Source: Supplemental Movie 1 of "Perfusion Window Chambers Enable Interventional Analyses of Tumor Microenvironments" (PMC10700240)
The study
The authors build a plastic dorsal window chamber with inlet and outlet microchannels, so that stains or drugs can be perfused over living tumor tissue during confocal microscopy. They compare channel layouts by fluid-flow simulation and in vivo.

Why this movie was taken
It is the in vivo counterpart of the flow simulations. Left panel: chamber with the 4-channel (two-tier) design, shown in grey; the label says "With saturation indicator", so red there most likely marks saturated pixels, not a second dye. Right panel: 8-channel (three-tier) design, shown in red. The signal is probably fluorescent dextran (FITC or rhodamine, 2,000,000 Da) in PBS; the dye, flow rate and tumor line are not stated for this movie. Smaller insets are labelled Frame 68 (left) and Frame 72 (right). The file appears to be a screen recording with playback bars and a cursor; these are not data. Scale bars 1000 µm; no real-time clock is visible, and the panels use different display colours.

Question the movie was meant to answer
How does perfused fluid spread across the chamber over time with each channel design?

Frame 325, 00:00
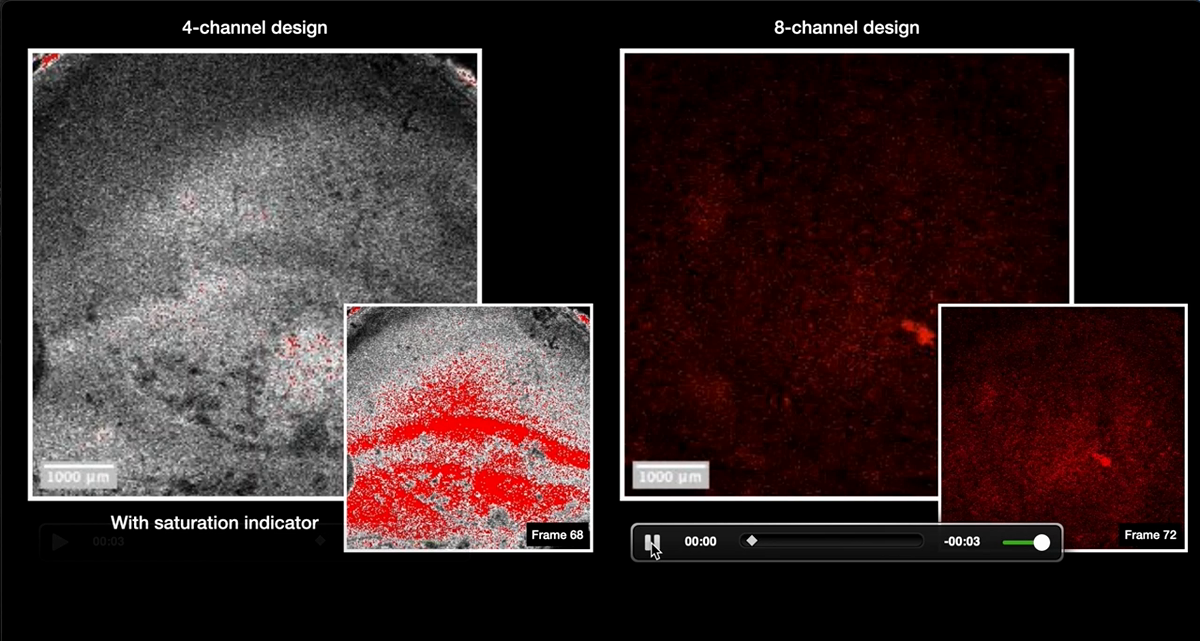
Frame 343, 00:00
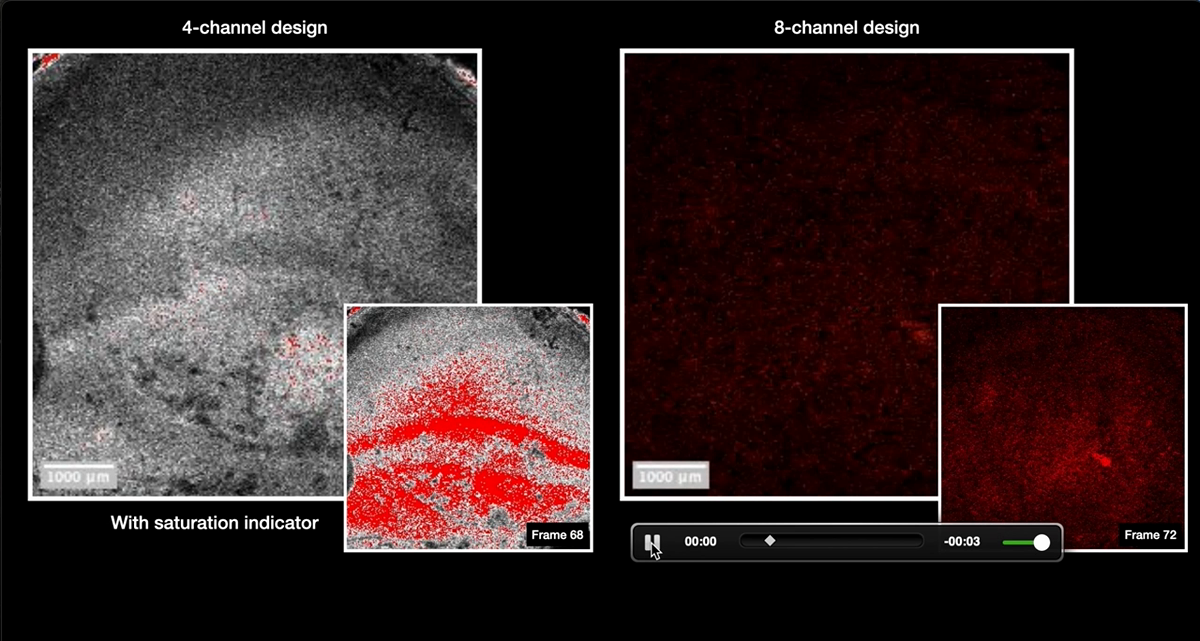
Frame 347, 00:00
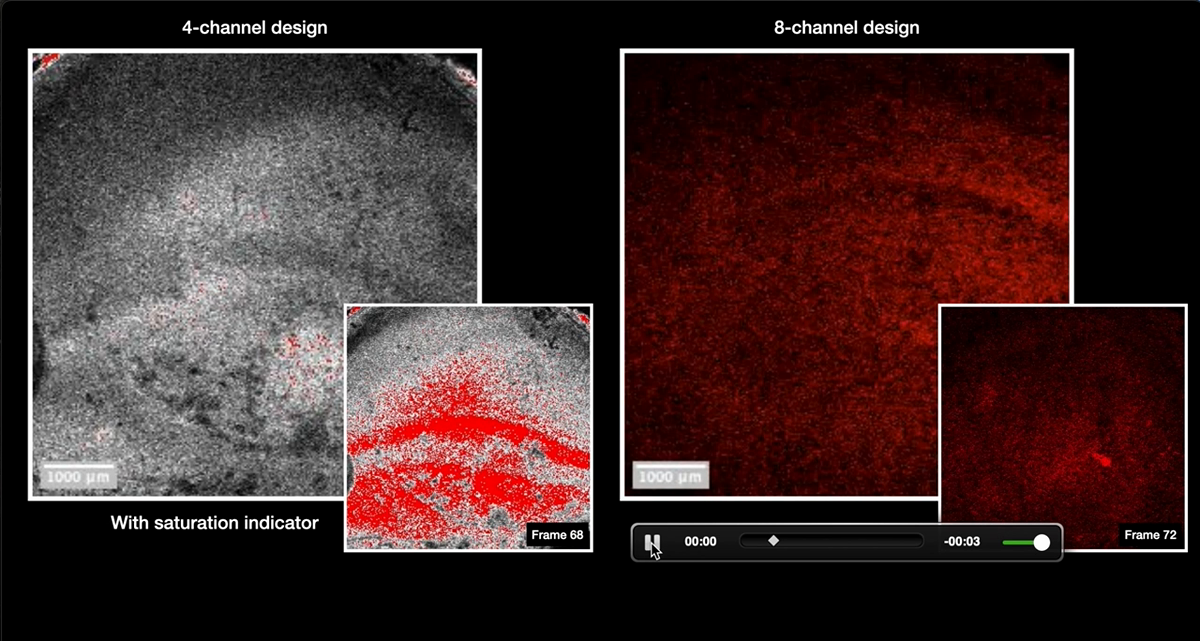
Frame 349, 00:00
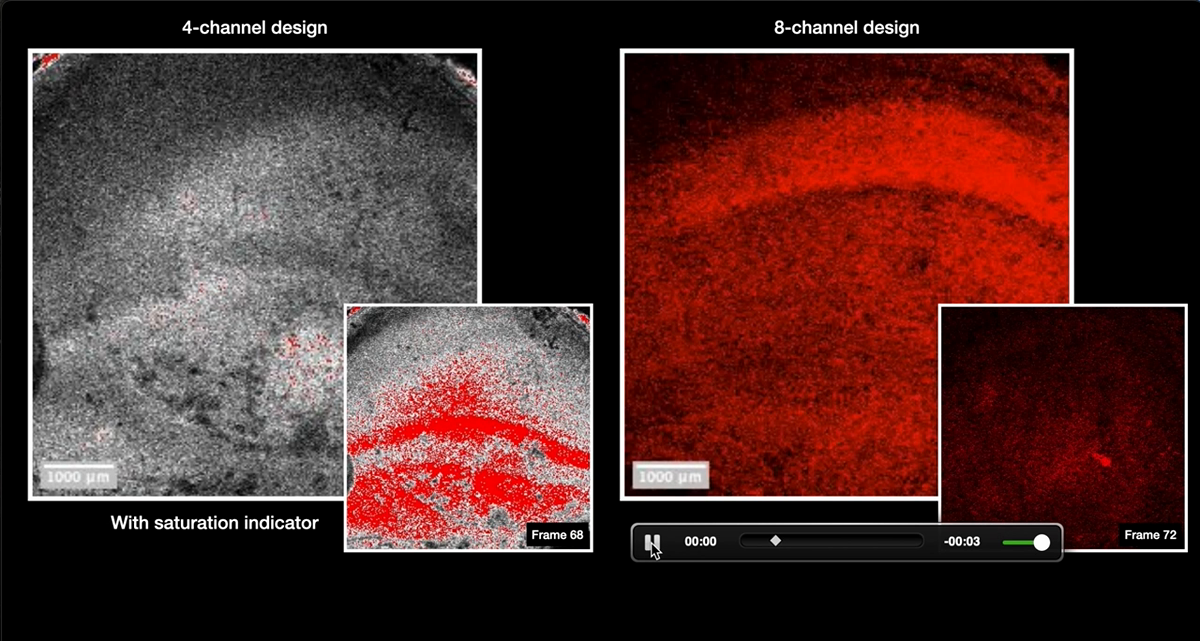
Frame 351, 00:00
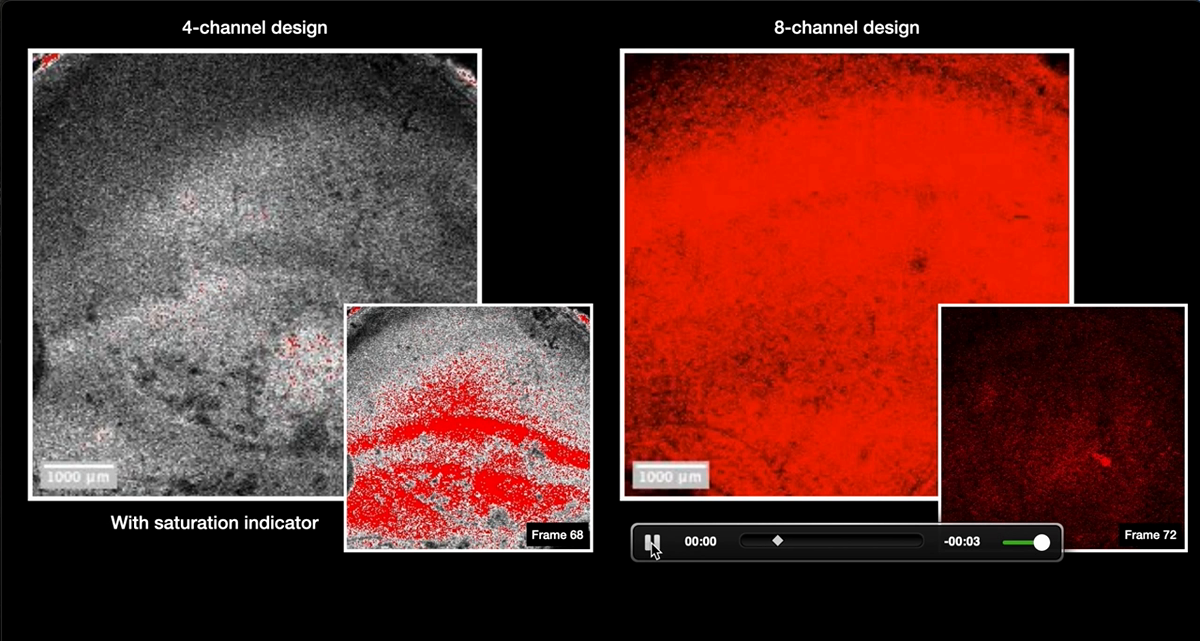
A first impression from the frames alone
Washout reverses twice in both chambers at a similar point of playback. Seen: in the 4-channel chamber a nearly frozen pattern gives way abruptly to a dome and dense curved band, which fades and returns; in the 8-channel chamber the loss slows, then signal jumps twice, the second time refilling the arc that cleared fastest. Passive dilution alone should not raise signal. Inference: a repeated protocol step, such as stopping and restarting flow, a syringe change or backflow, may return dye from channels and dead volume. If the real intervals match, tissue would receive small repeat doses after the nominal end of exposure. Joined acquisitions with a changed focus or gain could produce the same jumps.

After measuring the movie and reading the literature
Dye briefly returns during chamber rinsing
While dye is being rinsed out of an implanted mouse chamber the signal jumps back up twice in both chambers filmed, most likely because the pump was stopped and restarted for a syringe change; the authors' own graph already shows similar late bumps, though they do not discuss them.

The tests that would settle the cause, a flow log, timestamps or an uninterrupted bolus, cannot be run from these files, and Movie 2 speaks against a general effect: after 4 of 4 pauses its colour was lower, not higher.

What is seen is firm. In 2 of 2 chambers, one run each, dye signal rises again during washout. In the 4-channel chamber the pattern stands still at the pre-dye noise floor, then up to 72% of tissue blocks brighten, fade, and up to 54% brighten again. In the 8-channel chamber loss nearly stops, then 46% and 24% of blocks brighten in two single steps, while none do in the other 39 steps examined. The image does not shift, and fixed features do not brighten together. 'Twice' is slightly too neat: smaller rises in the 4-channel chamber come before the freeze and near the end.

The authors' labelled insets match frames 261 and 453, so both stills show a rebound rather than steady clearance. This places both first jumps near clip frame 65-66. Real time is unknown.

The cause is inferred. Methods describe a 1 mL inflow syringe, a pump stop for exchange to PBS, and 2.5 mL per run. A second exchange during PBS washing is therefore likely but not stated. Fig S8b shows late features on the washout tail: clear stalls in 3 of 4 flow rates, but two distinct rises in only one (15 mL/h). In three curves the second feature follows by 0.24-0.27 mL, as a slug crossing the inlet line would (read by eye). The roughly constant volume before the stall, 0.52-0.76 mL, is weak support because simple washout would do the same, and it is not constant when counted from nominal PBS start (1.03-1.47 mL). Fig S8a shows no visible return and its timing disagrees with the 20 mL/h curve. The stall falls at different fractions of the pulse in the two chambers (0.55 and 0.34).

I commit to pump stop and restart, probably for a syringe change, at about 0.78. Whether the returning dye came from the stopcock and tubing or was redistributed from within the chamber is untested. A spliced or refocused acquisition remains possible at about 0.08.

The source paper is the nearest known result: it plots such bumps without discussing them. Three other flow-system papers opened describe exchange or stop transients, not rebound. What is left is a technical caution for these two runs: stills taken just after a restart do not show steady clearance, and a nominal wash may not be monotonic. It is not a biological finding.

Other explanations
1. Flow disturbance without syringe change (backflow, pump mismatch, connector handling), about 0.12: fits freeze, pre-freeze rise and Movie 2's clean pauses; does not by itself predict similar late features at several flow rates.
2. Joined acquisitions, gain or focus change, about 0.08: single-frame jumps fit; against it, no shift, no common factor in spot, corners and edges, and opposite regional changes. Metadata unseen, so not excluded.
3. Dye leaking back from tissue or vessels, about 0.01: one-step onset and 2 MDa dextran speak against it.
4. Recording or compression artefact, below 0.01: the other panel is unchanged at those frames, and the authors' insets match rebound frames.

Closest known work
PMC10700240 (opened; the source) is nearest: Fig S8b plots similar late bumps and Methods describe the exchange; left over is only the spatial pattern of the return and its likely cause, undiscussed there.
PMC7581773 (opened, passages): reagent exchange with 1 and 10 mL syringes in flow cells; same concern with exchange time, no rebound in passages read.
PMC10673418 (opened, passages): compliance delays steady flow from syringe pumps; no dye return.
PMC7281095 (opened, passages): flow takes longer to stop after a pump is turned off when air is in the syringe; stop transient only.
Other search hits were not opened.

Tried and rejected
Gain/offset (spot, corners, edges), shift (registration), recording artefact (opposite panel, inset match), ordinary washout (0 of 39 other 8-channel steps show rising blocks). Movie 2 tested for washout rebound: negative, 0 of 4. Volume calibration of the movie itself: not usable, fractions 0.55 and 0.34 disagree. My earlier statement that every S8b curve stalls was wrong (3 of 4) and is withdrawn; so is the use of constant stall volume as strong proof.

